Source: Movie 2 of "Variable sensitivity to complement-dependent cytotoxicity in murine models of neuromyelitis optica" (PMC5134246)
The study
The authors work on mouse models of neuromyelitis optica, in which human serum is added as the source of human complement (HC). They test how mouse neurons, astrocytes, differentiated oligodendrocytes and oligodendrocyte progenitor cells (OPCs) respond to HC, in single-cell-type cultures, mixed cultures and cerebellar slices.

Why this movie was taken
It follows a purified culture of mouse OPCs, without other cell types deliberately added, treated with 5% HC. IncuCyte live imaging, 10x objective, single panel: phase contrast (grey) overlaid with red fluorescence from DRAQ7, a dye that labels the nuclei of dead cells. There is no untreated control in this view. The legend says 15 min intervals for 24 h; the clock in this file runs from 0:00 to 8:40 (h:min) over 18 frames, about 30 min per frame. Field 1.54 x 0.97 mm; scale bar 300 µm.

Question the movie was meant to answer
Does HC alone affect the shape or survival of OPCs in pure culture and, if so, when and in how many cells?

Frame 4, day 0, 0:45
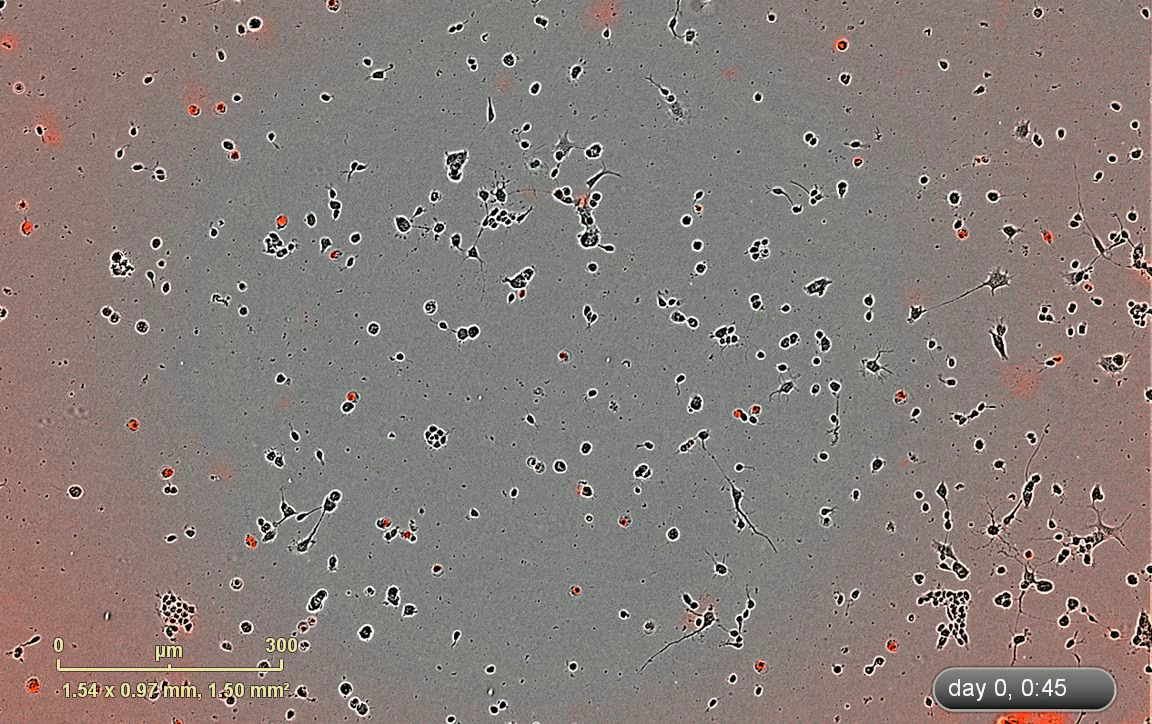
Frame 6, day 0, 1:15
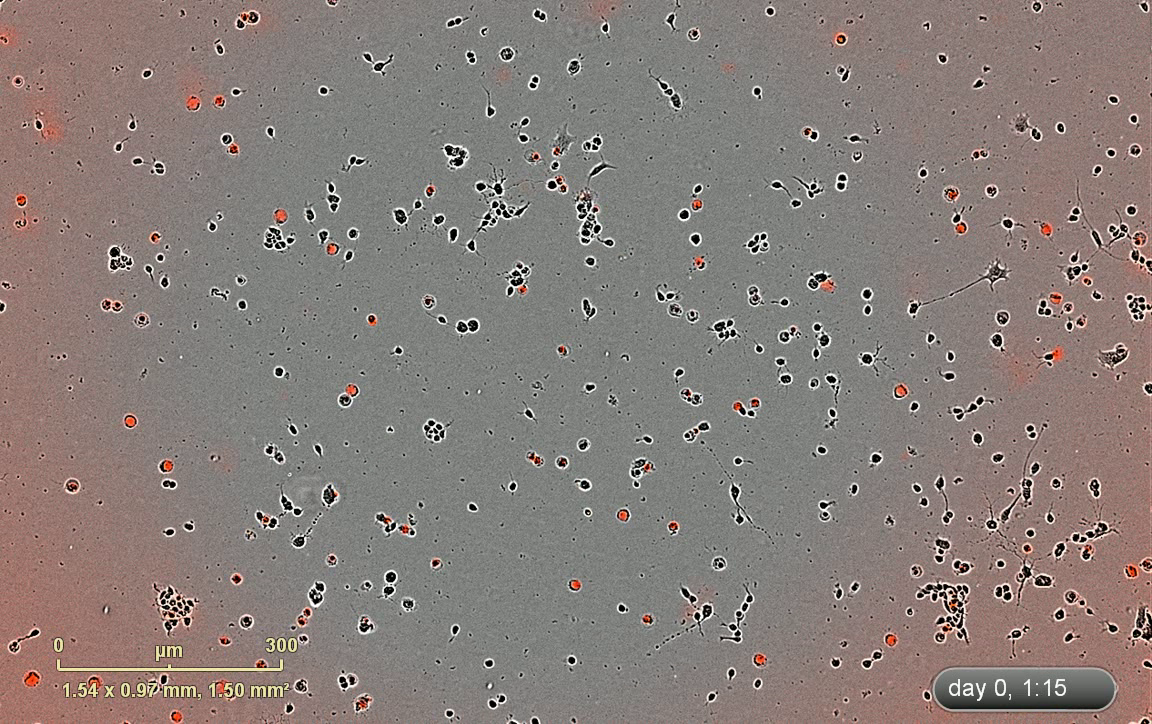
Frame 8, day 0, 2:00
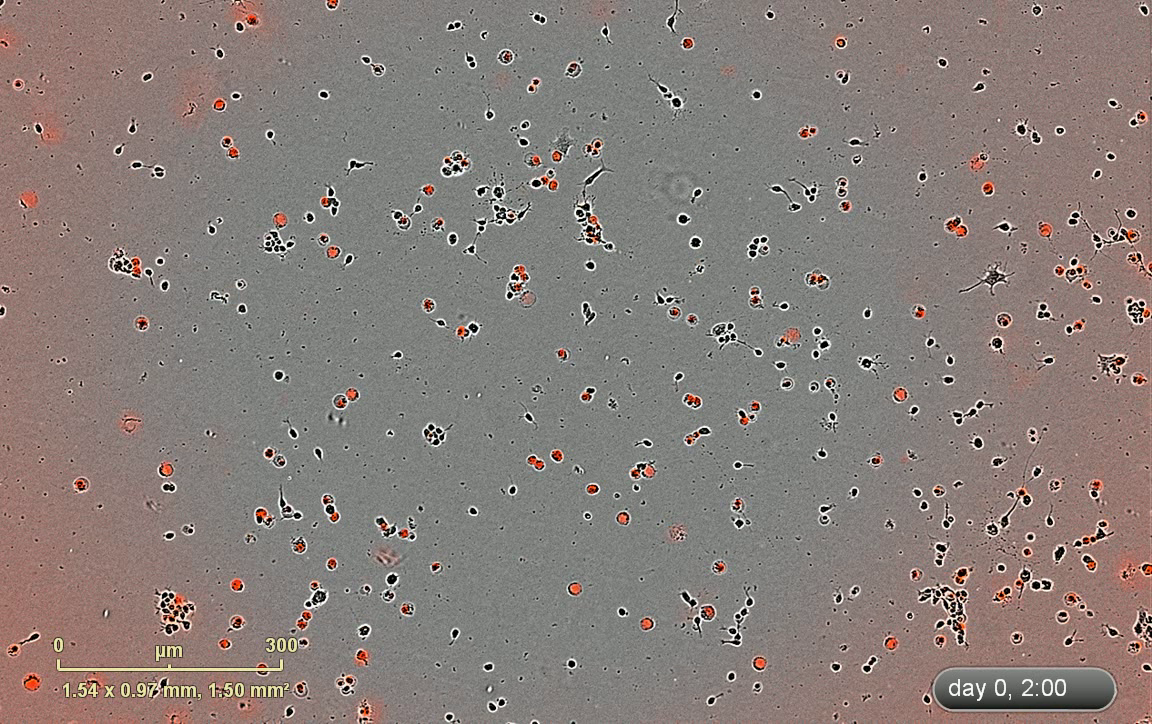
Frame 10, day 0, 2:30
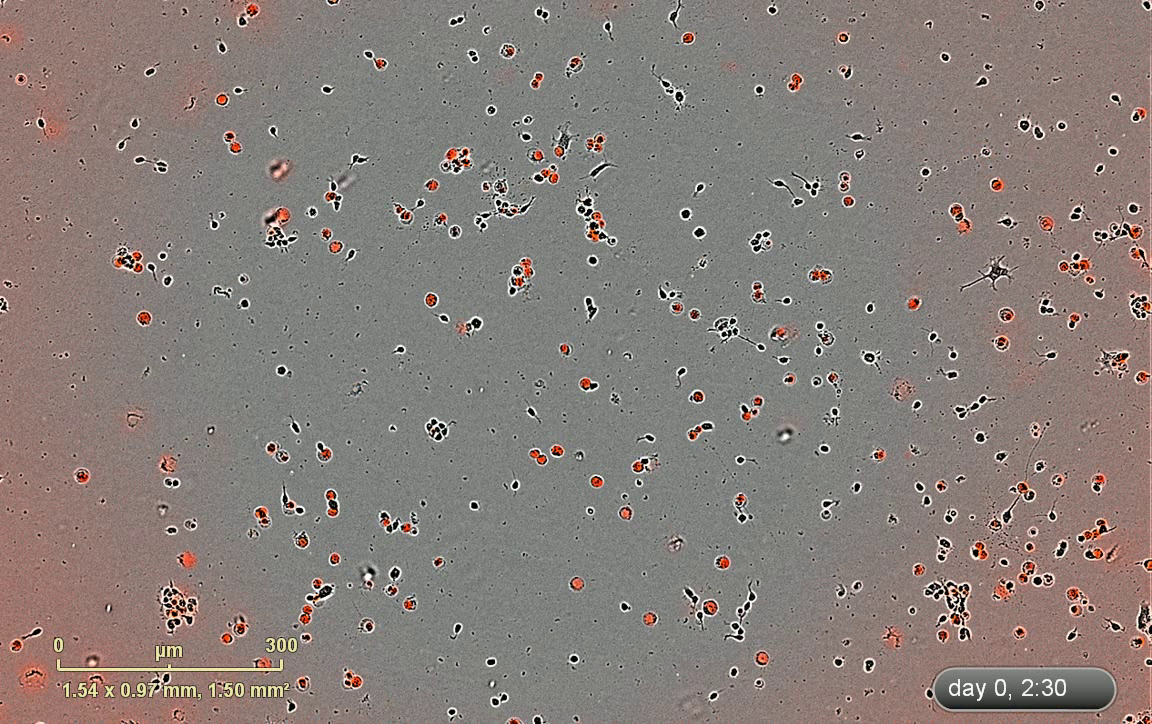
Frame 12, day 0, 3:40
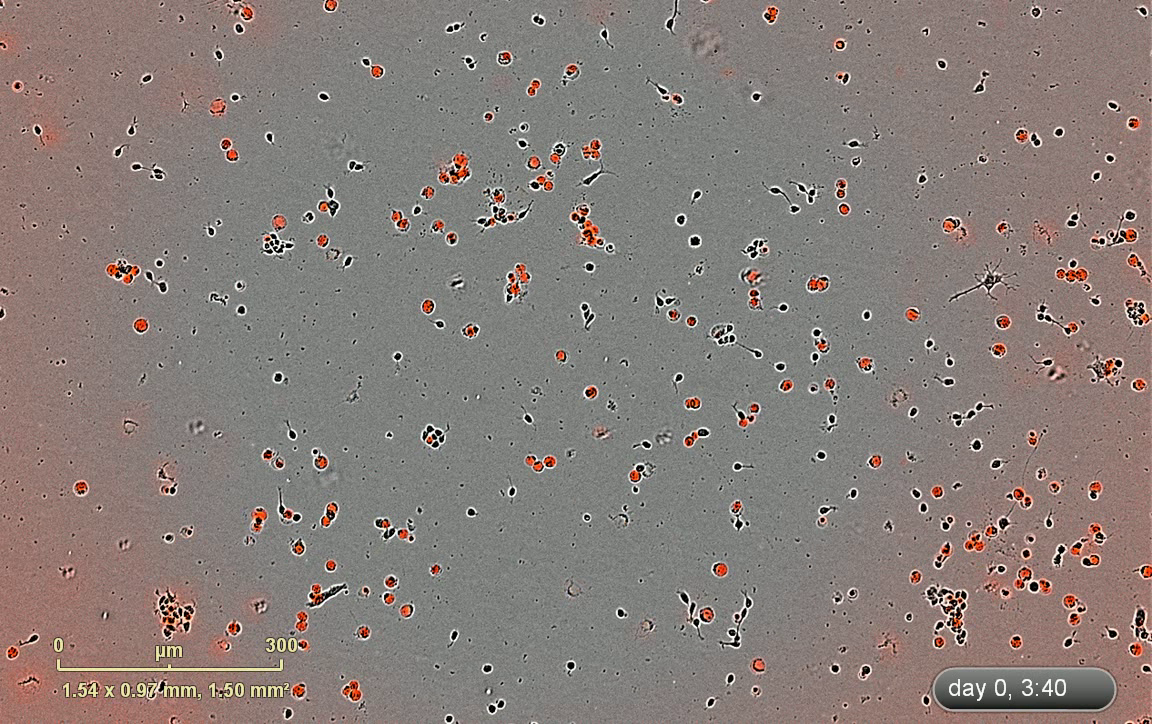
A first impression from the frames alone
A cell amid fragmenting processes stays dye-free and later regrows arms, so process breakdown may not commit an OPC to death. Seen: by 0:45 this cell sits in a mesh of thin branched processes. Around 2:00-2:45 much of the mesh is reduced to strings of dots beside it, yet the body stays dye-free. By 4:40 it has a new crown of processes, and by 8:40 fewer, longer arms. Elsewhere (central bipolar cell) beading was followed by DRAQ7 uptake. Established: nucleated cells can shed or internalise C5b-9, and processes can fragment locally through calcium and calpain. Inference: the cell may lose injured processes while protecting its soma, a compartmental survival route distinct from all-or-none lysis. Uncertain: some of the dotted remnants may belong to neighbours that died.

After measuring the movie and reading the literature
Two neighbours confused: beaded cell dies, other survives
The cell whose arms broke into dots in human serum took up the death dye about an hour later, and the cell that later grew new arms is a different one 20 µm away that withdrew one branch as an unbroken line.

What cannot be tested comes first: this movie has no untreated partner, no membrane label, no lineage marker and no C5b-9 stain, so it cannot say why a cell retracts or regrows. What it can test is whether the cell that lost its processes is the cell that regrew. It is not.

The first reader saw a spiky OPC in a mesh of fine processes, then strings of dots, then a dye-free cell with new arms. After removing stage jitter, two bodies about 20 µm apart are visible in all 17 distinct frames. Cell A owns the mesh. Its processes bead at 1:15-1:30 and are rows of dots by 2:00, when the body swells into a ring. Continuity of its upward process falls from 0.76 at 1:15 to 0.24 at 2:00. DRAQ7 is at background to 2:00, positive at 2:30 and strong by 3:40. A's dye has faded by 8:40, so a dye-free body in the last frame need not be alive.

Cell B is the neighbour held by a thick stalk to the cell with the long upward tail. Its right branch shortens as an unbroken line and is gone by 1:00. It never stains, and from about 4:40 it carries new arms. Its stalk is less continuous after 2:15 (0.47-0.79), so B is not static. Brief beading between frames cannot be excluded.

Is there another beaded survivor? In 6 of 6 hand-picked cases where a beaded or breaking process could be followed to a body, that body took up dye. In the oligodendrocyte movie it was 7 of 7 branched cells, one of them weakly, while one bipolar cell stayed dye-free to 4 h. These are small, unblinded samples and do not exclude a rare survivor. Two observations limit the story: a small body with old debris at its tip stays dye-free without regrowing, and a cell that retracted its arms without clear beading died anyway. Smooth retraction is therefore not a sign of safety.

The paper reports 42% OPC death at 4 h with a flattening curve and near-control death in IgG- or C1q-depleted serum, so survivors are expected. Rat OPCs not killed by 10% human serum look more elongated by 4-20 h, so B's outgrowth may be ordinary. The nearest published result that I opened is PMC3676349, where oligodendrocytes retract and regrow processes with an intact soma after cutting or NMDA.

What is left is one surviving cell, presumably an OPC, that retracted a branch and later sprouted. The compartmental-survival claim should be dropped for this cell.

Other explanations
1. Compartmental survival of one cell after fragmentation (about 2%). For: a dye-free cell with new arms stands among dots. Against: the beaded cell is another body and stains; 0 of 6 beaded cases recovered.
2. B was sublytically attacked and recovered (about 25% as an account of B alone). For: branch lost in the first hour, regrowth after 3:40. Against: untested, no C5b-9 stain.
3. B shows ordinary process movement, or a response to handling or to losing neighbours (about 55% as an account of B alone). For: in Fig. S4b, rat OPCs that are not killed by 10% HC look rounder at 0 h and more elongated at 4-20 h (by eye, small panels), so outgrowth in serum without lysis occurs. Against: rat cells, no matched mouse control.
4. B is a resistant or contaminant cell (about 20% as an account of B alone). For: other cells also survive. Against: no marker either way.
5. B is dead but unstained (under 1%). Against: it grows arms.

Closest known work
PMC3676349 (opened, passages) is nearest: rat oligodendrocytes retract and regrow processes with an intact soma after cutting or NMDA (5 of 7 traced recovered, 2 died). Same: process loss and regrowth without soma death. Differs: oligodendrocytes, not complement, NMDA removed before regrowth. Left as new after it: one cell, presumably an OPC, doing a milder version in serum, cause untested.
PMC7160252 (opened, passages): sublytic C5b-9 promotes oligodendrocyte survival and a precursor-like state; no tracking of processes in the passages read.
PMC5134246 (source, opened): incomplete OPC killing.
PMC5366134 (abstract opening only): antibody- and complement-dependent oligodendrocyte loss.

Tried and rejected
First registration failed on a library argument, redone in a check. Tested B's early branch for beading: continuous shortening. Tested the upper-right spiky survivor: it shortens a tail and becomes radial, no bead trail or dye seen. Looked for beaded survivors in five OPC-movie crops and two Movie 1 crops: none clear; one ambiguous body with old debris. Smooth retraction as a marker of survival was rejected, because a cell that retracted without clear beading died. No blinded or whole-field count was made. Searches in checks gave no paper on OPC beading and recovery under complement; a check gave PMC3676349.

